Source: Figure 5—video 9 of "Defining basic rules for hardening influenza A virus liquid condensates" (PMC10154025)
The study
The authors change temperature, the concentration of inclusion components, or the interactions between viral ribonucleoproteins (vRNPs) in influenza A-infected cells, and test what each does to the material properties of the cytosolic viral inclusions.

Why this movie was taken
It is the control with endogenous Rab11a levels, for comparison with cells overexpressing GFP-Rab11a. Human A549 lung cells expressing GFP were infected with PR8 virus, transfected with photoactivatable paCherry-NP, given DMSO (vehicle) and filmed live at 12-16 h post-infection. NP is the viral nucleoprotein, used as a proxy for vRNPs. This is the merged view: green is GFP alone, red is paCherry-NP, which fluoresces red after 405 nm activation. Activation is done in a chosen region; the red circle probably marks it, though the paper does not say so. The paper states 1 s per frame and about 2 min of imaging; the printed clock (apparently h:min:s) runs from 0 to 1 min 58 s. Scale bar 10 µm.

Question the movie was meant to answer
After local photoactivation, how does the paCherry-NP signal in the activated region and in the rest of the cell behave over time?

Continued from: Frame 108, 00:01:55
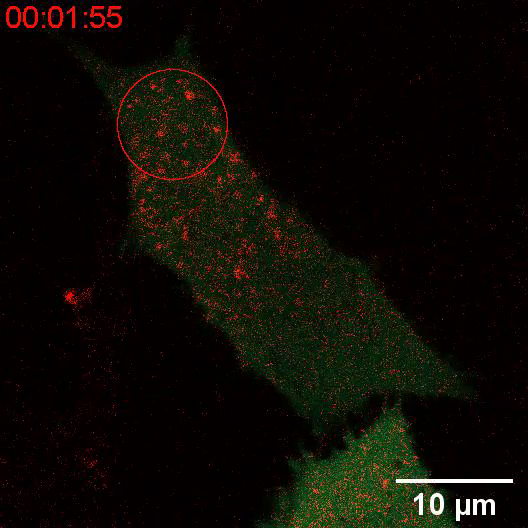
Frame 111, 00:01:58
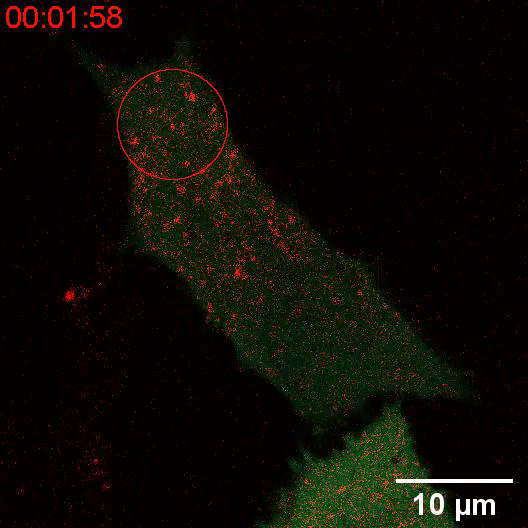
The inclusions keep moving without any net change over these last 3 s. The tip body brightens at 116 s, then stays compact within about 0.4 µm of its place, so it is still cohesive and probably tethered. The exported inclusion's site loses its compact spot at 116 s, but a small one is back there by 118 s. Defocus or reassembly could explain this, so my suggestion that it was dispersing is weaker. The mid-cell speck stretches, then compacts in place. Other small spots in the circle appear or vanish within a second or two, too fast to assign to fusion or exchange.

By the end, paCherry-NP puncta are about as dense in the cytoplasm just beyond the circle as inside it, at least double the density there before activation. Farther on, in the mid-cell, they are hardly denser than before activation, so spread to that distance is not shown. At natural Rab11a levels, free NP probably spread within seconds, while vRNP carriers exchanged more slowly by short, reversing steps. The whole cell has also dimmed, by bleaching or loss from the focal plane, so the circle's loss is not all transfer, and few carriers could be traced.

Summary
Influenza vRNPs, known to ride on Rab11a membranes, gather in the cytosol as liquid-like inclusions. Here, paCherry-NP switched on at one end of the cell between 6 and 8 s, revealing puncta, probably inclusions, and a haze. The haze left the tip largely by 19–21 s while the far end brightened slightly at 10–16 s, as expected if free NP diffuses away; GFP dimmed by the pulse refilled the circle just as fast. The puncta dispersed more slowly. From 16 to 63 s the brightest stayed in or beside the circle, shuffling by 0.5–1 µm and often reversing. Neighbours touched at 19 and 24 s but parted at 22 and 25 s; a candidate fusion near the tip at 72–77 s was not proven. One edge inclusion left the circle at 63–66 s, then moved back and forth just outside it, stretching and perhaps dividing at 93–98 s, until its identity blurred after 110 s. By 118 s puncta inside were dimmer, and those just outside were as dense. Vesicle-bound vRNPs pulled by motors yet loosely tethered could behave this way, as could inclusions sliding on the ER, where they are known to fuse, divide and slide [PMC10695400].

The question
The movie answers it partly. Inside the circle, mean paCherry-NP triples at 8 s; about 60% of that gain remains at 30 s and about a quarter at 118 s. The cytoplasm just beyond gains about 40% over its earlier level at once, holds most of this to 74 s, and is still above it at 118 s. The circle-to-neighbour ratio falls from 1.8 to about 1.0, which uniform bleaching would not produce, so transfer is likely. It is not the whole loss, since the cell's mean signal also falls by almost 30%, from bleaching or focus. The far end's rise is brief. Puncta just beyond the circle at least double over their density before activation, but mid-cell puncta hardly exceed it. One inclusion's exit is followable at 63–66 s. In the companion GFP-Rab11a movie, two activated bodies about 2 µm wide stay largely in place and keep nearly half their gain. That suggests slower loss, but these are single cells with differently chosen regions.

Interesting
1. Inclusions repeatedly touched and parted without lasting fusion (19–25 s). Separate membrane carriers may keep condensates apart. Moderately sure of the contacts, less of the cause, because overlap in depth is possible. Fast three-dimensional imaging with labelled Rab11a and two-colour NP would test mixing.

2. The edge inclusion reversed direction repeatedly and stayed near one margin, suggesting opposing motors or a tether. At 93–98 s it drew out to the circle's boundary and a smaller spot remained there, a candidate fission. Fairly sure of the motion until about 100 s, though its identity is uncertain at 69–71 s. Tracking it beside labelled microtubules and ER, with nocodazole or dynein inhibition, would separate these.

3. A mid-cell speck was present before activation, held still to 19 s, moved about 1.6 µm by 25 s, then stood out about twice as strongly and stayed near its new place to the end. It may have fused with a faint neighbour, gained activated NP, or come into focus; its mobility argues against a fixed autofluorescent body. Fairly sure of the move, not of the cause. Sec16 co-labelling would test whether it parked at an ER exit site, and unactivated and untransfected controls would test its label.

